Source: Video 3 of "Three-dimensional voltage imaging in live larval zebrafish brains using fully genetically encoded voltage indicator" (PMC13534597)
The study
The authors build an oblique plane (single-objective light-sheet) microscope and use it to image membrane voltage in neurons of live larval zebrafish carrying a genetically encoded voltage indicator, without added dye.

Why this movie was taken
It is the fast single-plane recording of the spinal cord. Larvae (4–6 dpf) express Ace-mNeon2-Kv2.1, a soma-enriched membrane indicator, in nearly all neurons (HuC/elavl3 QFDBD–QUAS). Its fluorescence falls when a cell depolarises. Larvae were paralysed with pancuronium and exposed to 20 mM PTZ to raise neuronal activity. Images were acquired at 1002 Hz with 488 nm excitation; the recordings were denoised for analysis. Fluorescence is grey; the red overlay is not explained in the text and presumably marks fluorescence change. Top: whole field, scale bar 50 µm. Bottom: magnified boxes 1–3, scale bars 10 µm. The printed clock runs from 7.485 to 9.480 s.

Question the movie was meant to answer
Does the signal change over time in individual spinal cord cells, and if so where, when and how briefly?

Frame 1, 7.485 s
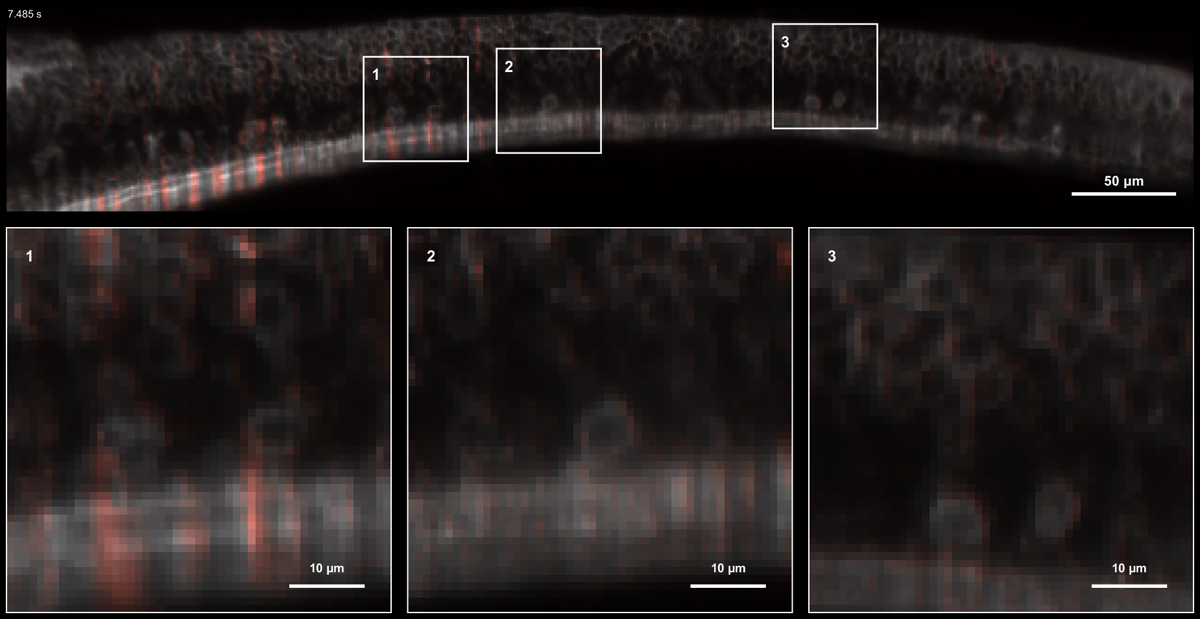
These are neurons of a living larval spinal cord, held still because pancuronium blocks acetylcholine receptors at the neuromuscular junction while the central circuits stay able to fire. Ace-mNeon2 sits in their membranes: depolarisation shifts the Ace rhodopsin's absorption so that it quenches mNeonGreen more, and fluorescence falls within milliseconds. The Kv2.1 tag concentrates the indicator at the soma, so neurons appear as rings around dark interiors. Small rings pack tightly along one side of the cord; larger, more isolated ones, such as the pair in box 3, lie near a bright longitudinal band, probably axon-rich neuropil. Those larger cells could be motor neurons or interneurons; shape alone cannot decide.

In these circuits, excitation is normally held in check by GABA and glycine. PTZ blocks GABA-A receptors, so firing should become stronger and more synchronous. Sampling about every millisecond can test whether individual cells change briefly.

At 7.485 s the overlay is strongest along the band toward one end of the cord and in box 1, and weak on the somata in boxes 2 and 3. In box 1 it forms streaks crossing cell borders, so uneven light-sheet illumination could contribute. One frame cannot establish that any cell is spiking; this serves as the reference.

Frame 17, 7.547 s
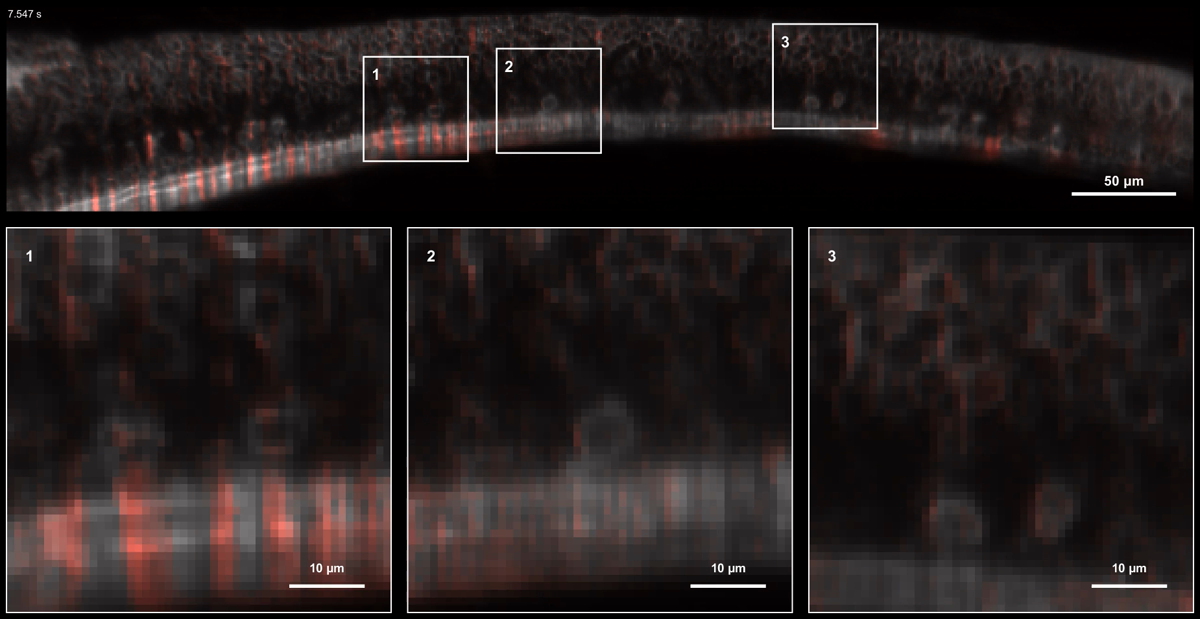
The box 2 neuron probably fires, or at least depolarises briefly, between the two endpoint frames. Its membrane carries a faint overlay at 7.514 s, a strong one around nearly the whole ring at 7.530 s, and little by 7.535 s. The signal follows the soma outline while the band beneath it stays weak, which argues against an illumination streak. A slow build-up and a fall within about 5 ms would suit synaptic depolarisation leading to a spike, which voltage-gated potassium channels then repolarise. If the overlay marks ΔF/F, this is the indicator dimming; without a trace, spike and subthreshold potential cannot be separated.

Its neighbours do not share the transient. The box 3 pair shows only faint, partial edges, so this moment is not a cord-wide synchronous discharge despite PTZ. In box 1 the band's streaks slide about 3 µm toward box 2 in 60 ms and ignore cell borders. At about 50 µm/s they are thousands of times slower than typical axonal spikes, so I would not call them axonal firing.

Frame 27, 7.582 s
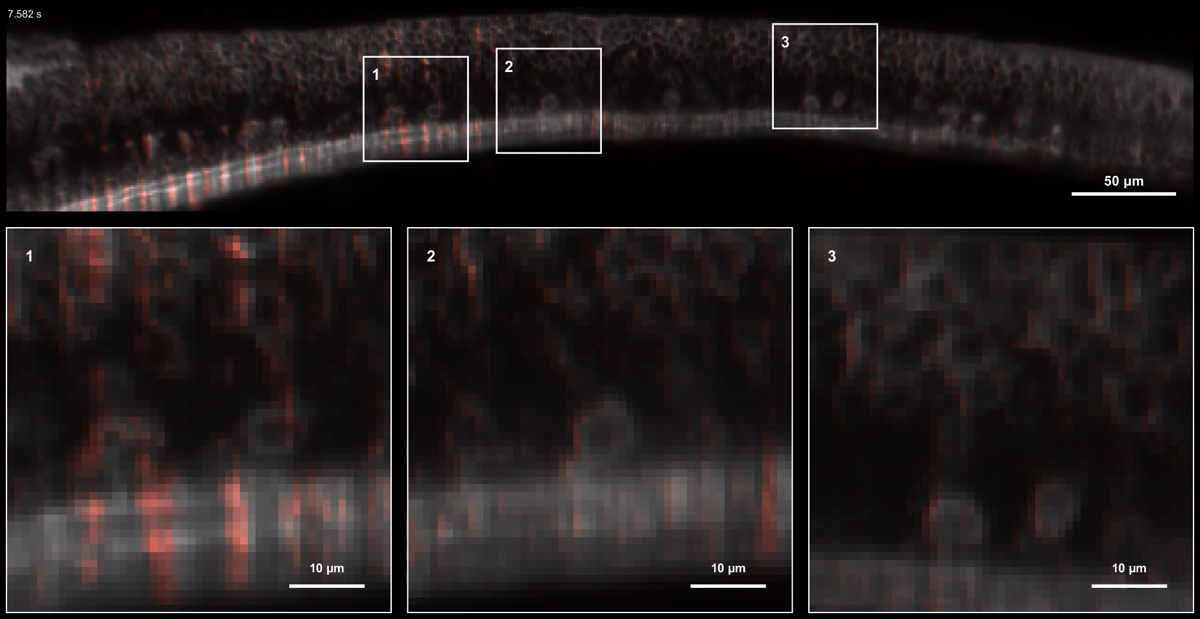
The box 2 neuron stays quiet for nearly 50 ms after its brief transient, and its overlay is now lower than in the 20 ms before it. A neuron that depolarises slowly, spikes and is then reset by its potassium channels would behave this way. There is no second ring-wide signal, so there is no sign here of a sustained burst. PTZ probably leaves glycinergic inhibition working, and glycine is the main inhibitory transmitter in the developing zebrafish cord (PMC7029186). It may be limiting repeated firing, or the neuron may simply lack further excitatory input.

Its neighbours show no convincing depolarisation. The overlay rises and falls together across the band, box 2 and box 3 within a few milliseconds, which suggests a shared intensity fluctuation. At 7.582 s the soma in box 1 farther from box 2 is marked on one edge only, just as a drifting streak reaches that edge. Depolarisation should change the whole ring, so a shadow passing over the tissue is likelier.

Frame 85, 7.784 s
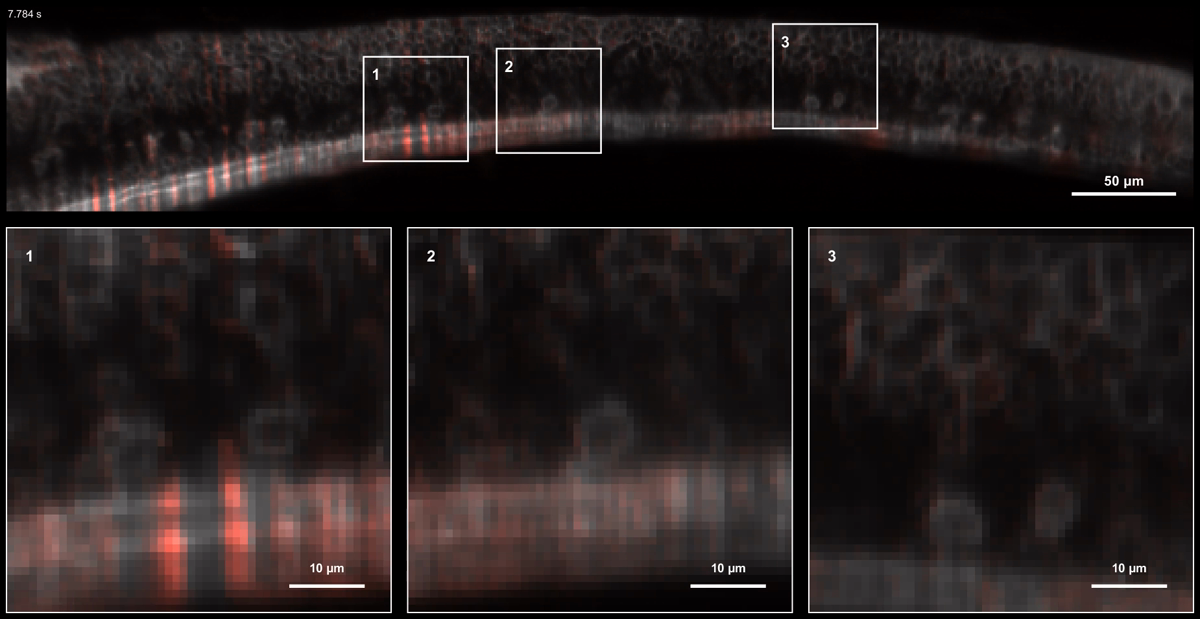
The box 3 neuron nearer box 2 depolarises and probably fires at 7.700 s. Overlay builds slowly on its soma from about 7.65 s, jumps to a nearly whole-soma signal at 7.700 s, is down by 7.704 s, and fades to baseline by 7.73 s. A slow approach to threshold followed by a spike and reset would do this. Its partner gains only a faint rim and the box 2 neuron stays quiet, so firing under PTZ is not shared.

The axon-rich band changes in two non-neuronal ways. Its diffuse overlay flashes at 7.683, 7.694, 7.705, 7.717 and 7.728 s, a fixed 11 ms interval, and the tissue above and the fringe below change with it. Axon volleys would hardly keep such strict time over so long a stretch, so a flickering light source is likelier.

In box 1 a pair of streaks drifts toward box 2, about 9 µm between 7.605 and 7.784 s, or roughly 50 µm/s. On the other side of a point about 30 µm outside box 1, further streaks travel in files the opposite way. Blood cells streaming both ways from a vessel junction, shadowing the sheet, would fit; shadows of moving red cells are a known artefact in zebrafish light-sheet imaging (PMC6158350). One streak passes over a soma near 7.61 s and marks only part of it.

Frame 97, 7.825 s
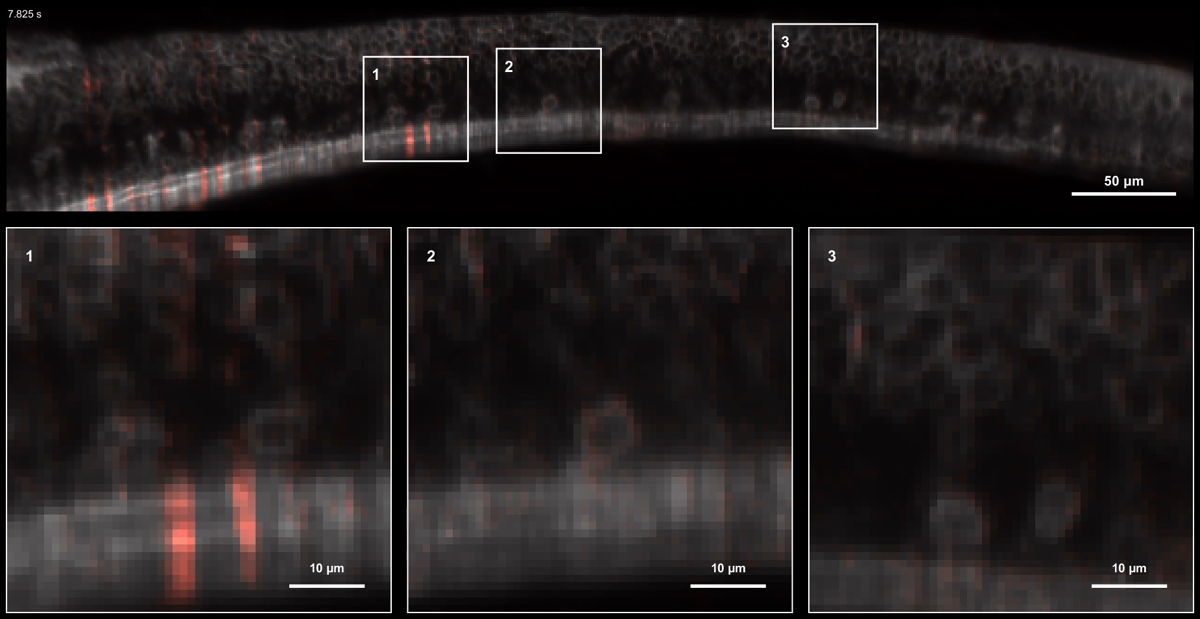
The box 2 neuron depolarises briefly again and probably fires a second spike, about 280 ms after the first transient. Its membrane shows little overlay at 7.801 s, a strong signal around the whole ring at 7.810 s, and almost none by 7.818 s, so the event lasts less than about 17 ms. Fast repolarisation by voltage-gated potassium channels would fit. Weak overlay on the soma at 7.791 s and on the ring at 7.825 s may be synaptic potentials, but is close to flicker.

The neighbouring band is only faintly marked at 7.810 s, and at 7.818 s it brightens in overlay while the soma is quiet. This separation argues that the soma signal is not shared light fluctuation. The box 1 and box 3 somata do not join in, so this looks like sparse, single-cell activity rather than a PTZ-driven synchronous discharge.

The box 1 streaks keep drifting together toward box 2, a little over 1 µm in 41 ms, still far too slow for axonal spikes.

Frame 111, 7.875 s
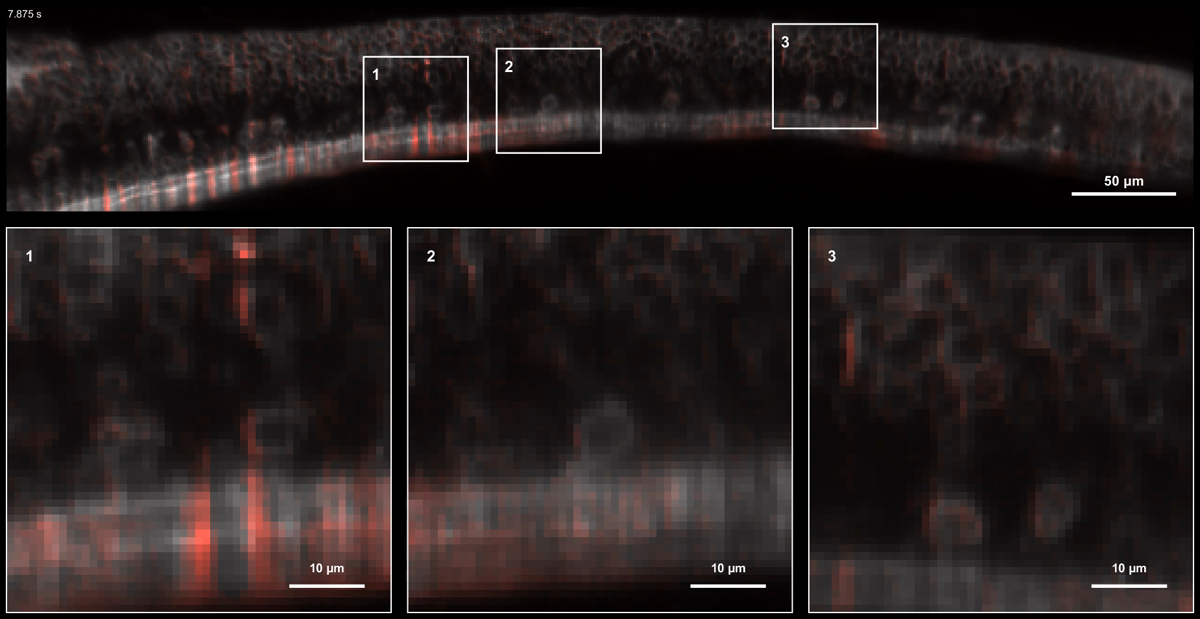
The box 2 neuron depolarises again, probably firing a third spike only about 40 ms after the second. Its soma has little overlay at 7.842 s, a strong ring at 7.850 s, a weaker one at 7.855 s and little by 7.865 s. The gap before the previous event was about 280 ms, so excitatory drive may be rising. This weakens my suggestion that inhibition limits repeated firing, though two events are not yet a sustained burst. The other boxed somata again do not share the transient.

At 7.875 s diffuse signal covers the axon-rich band in box 1 and the adjoining half of box 2, but it has collapsed 1 ms later. So brief a flash, shared by the dim fringe and matching the earlier 11 ms rhythm, again suits light flicker better than neurite input.

The box 1 streaks keep drifting, but one advances about 2.5 µm and the other about half that, so their spacing is not strictly fixed. Separately moving blood cells would suit that.

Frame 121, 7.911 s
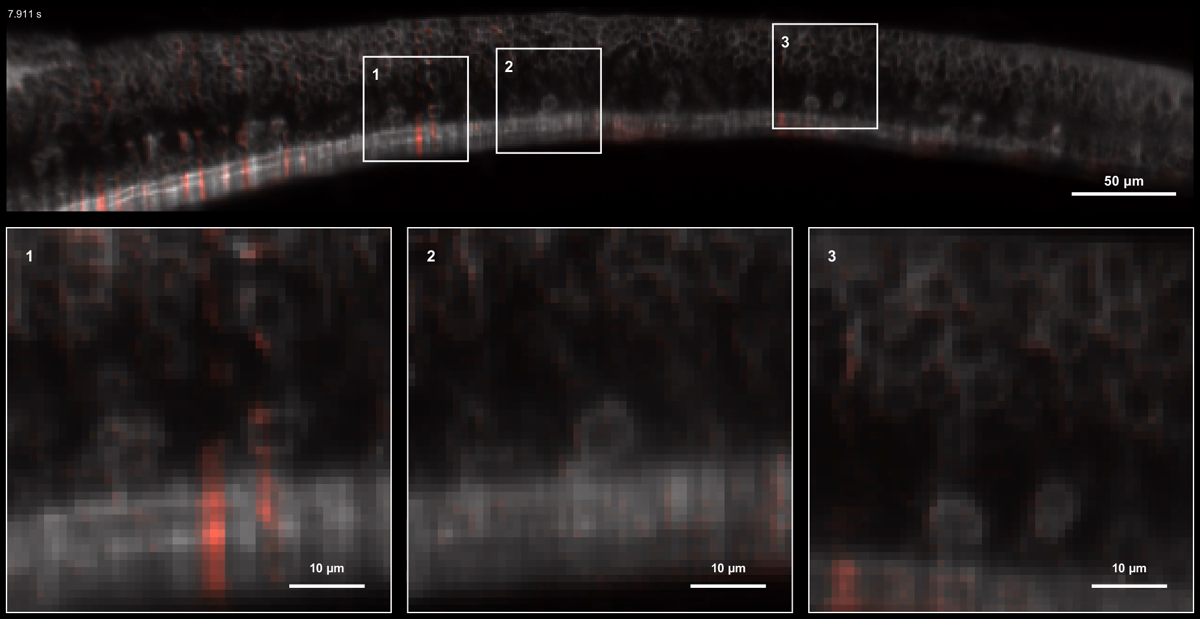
The box 3 neuron nearer box 2 depolarises briefly and probably fires again, 186 ms after its event at 7.700 s. Its membrane carries weak overlay from about 7.87 s, strong signal over nearly the whole soma at 7.886 s, only slightly less at 7.887 s, and a trace by 7.892-7.897 s. A modest rise, then a peak mostly lost within about 6 ms, would suit slow depolarisation to threshold, followed by potassium-channel repolarisation.

Its partner, only about 13 µm away, stays almost unmarked, as does the box 2 soma, so local light or focus changes are unlikely to explain it. The two larger cells do not fire as a unit: activity under PTZ still appears one neuron at a time, perhaps because each receives different input.

The axon-rich band keeps flashing for a millisecond or so at a time, with no soma in boxes 1 or 2 following it. The box 1 streaks drift about 2 µm, again favouring a slow, non-electrical source.

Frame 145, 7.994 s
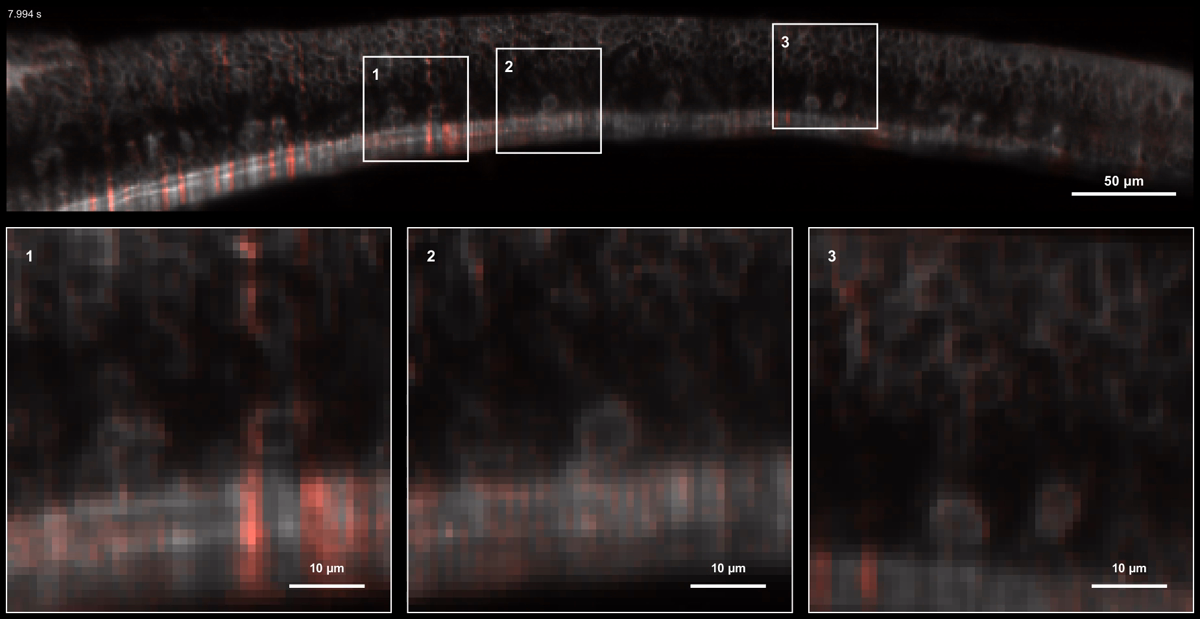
No soma in the boxes fires convincingly over these 83 ms. Frames here are only 1-10 ms apart, and the earlier events each marked the soma in more than one frame, so few spikes should be missed. The box 2 and box 3 neurons have therefore each fired briefly and returned to rest, without growing into a burst.

The axon-rich band gains diffuse signal at 7.965 and 7.994 s, but loses most of it within 1-2 ms each time. That is too brief for summed synaptic input to many neurites, and it keeps to the flicker rhythm seen before.

The box 1 streaks look clearly non-electrical. The leading one crosses a soma, marking the side it reaches first and then the far side by 7.965 s, whereas depolarisation should involve the whole membrane. Both move faster than before, about 55-65 µm/s, and align with marks in cells farther from the band, as shadows from passing blood cells might. At the end of box 3 nearer box 2, a patch of the band glows for over 100 ms without moving along it, then splits in two. That is also too slow for a spike; a blood cell passing through a vessel that crosses the plane is one guess.

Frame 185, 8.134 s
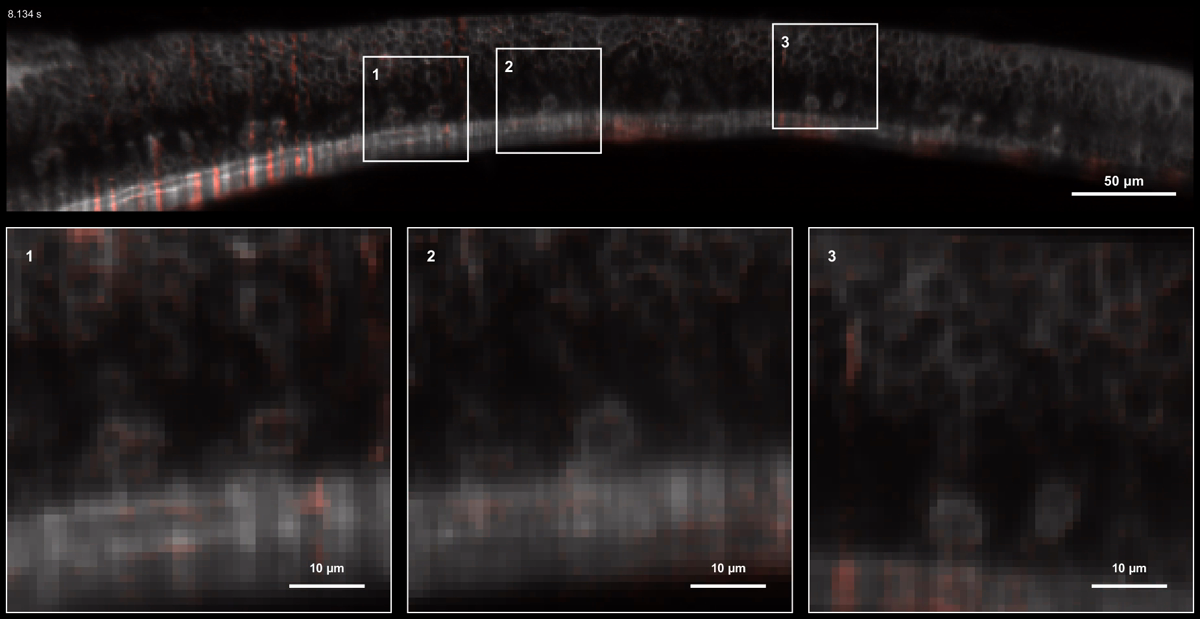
The box 2 neuron depolarises and probably fires a fourth time, at 8.027 s, 177 ms after its last event. Its ring carries little overlay at 8.022 s, a strong signal at 8.027 s, a weaker one at 8.031 s and little by 8.034 s, while the band beneath stays unmarked. The short doublet before it has not become a burst; the cell is back to single spikes.

A small soma in box 1 may fire at 8.124 s. It is the compact profile on the side of the box 1 cell farther from box 2, and it is marked strongly at 8.124 s only, with no streak near it. The band flashes in the same frame, so I am less sure of this one. The box 3 pair shows no whole-soma event.

The band's diffuse signal comes in flashes at 8.091, 8.102 and 8.113 s, again 11 ms apart and nearly absent between them, which points to light flicker. The leading box 1 streak moves about 9 µm by 8.110 s, faster at first, then slows almost to a stop. Such uneven progress would suit blood cells in a small vessel.

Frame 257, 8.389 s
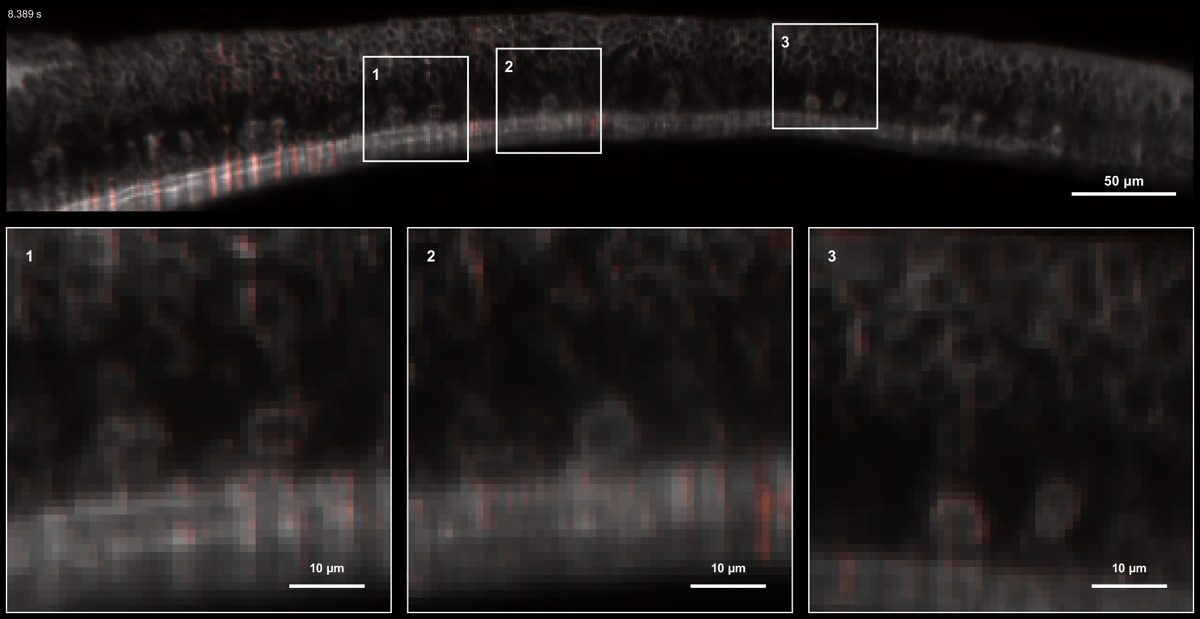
Three neurons fire in turn, each alone. One box 1 soma, the one nearer box 2, is marked around its whole ring at 8.137 s and still at 8.141 s, and is quiet by 8.147 s. The band beside it is dark and the nearest streak lies beyond it, so a spike is likely; this is the first convincing event in that cell. The box 3 neuron nearer box 2 follows at 8.187 s, after a rise over tens of milliseconds, and is back near baseline by 8.201 s. Its partner stays quiet.

The box 2 neuron then gives its strongest signal so far. Overlay fills the ring at 8.300 and 8.301 s, is a third as strong by 8.305 s and is near baseline by 8.310 s, while its band shows almost nothing at the peak. A single spike with fast repolarisation fits. It comes 274 ms after the previous one, so the cell fires slowly and singly rather than bursting.

The box 1 band is marked at 8.305 and 8.350 s, but not steadily: it darkens within milliseconds, then flashes again at 8.362, 8.373 and 8.384 s. That regular 11 ms spacing again suits light flicker. It has no fixed relation to the soma spikes.

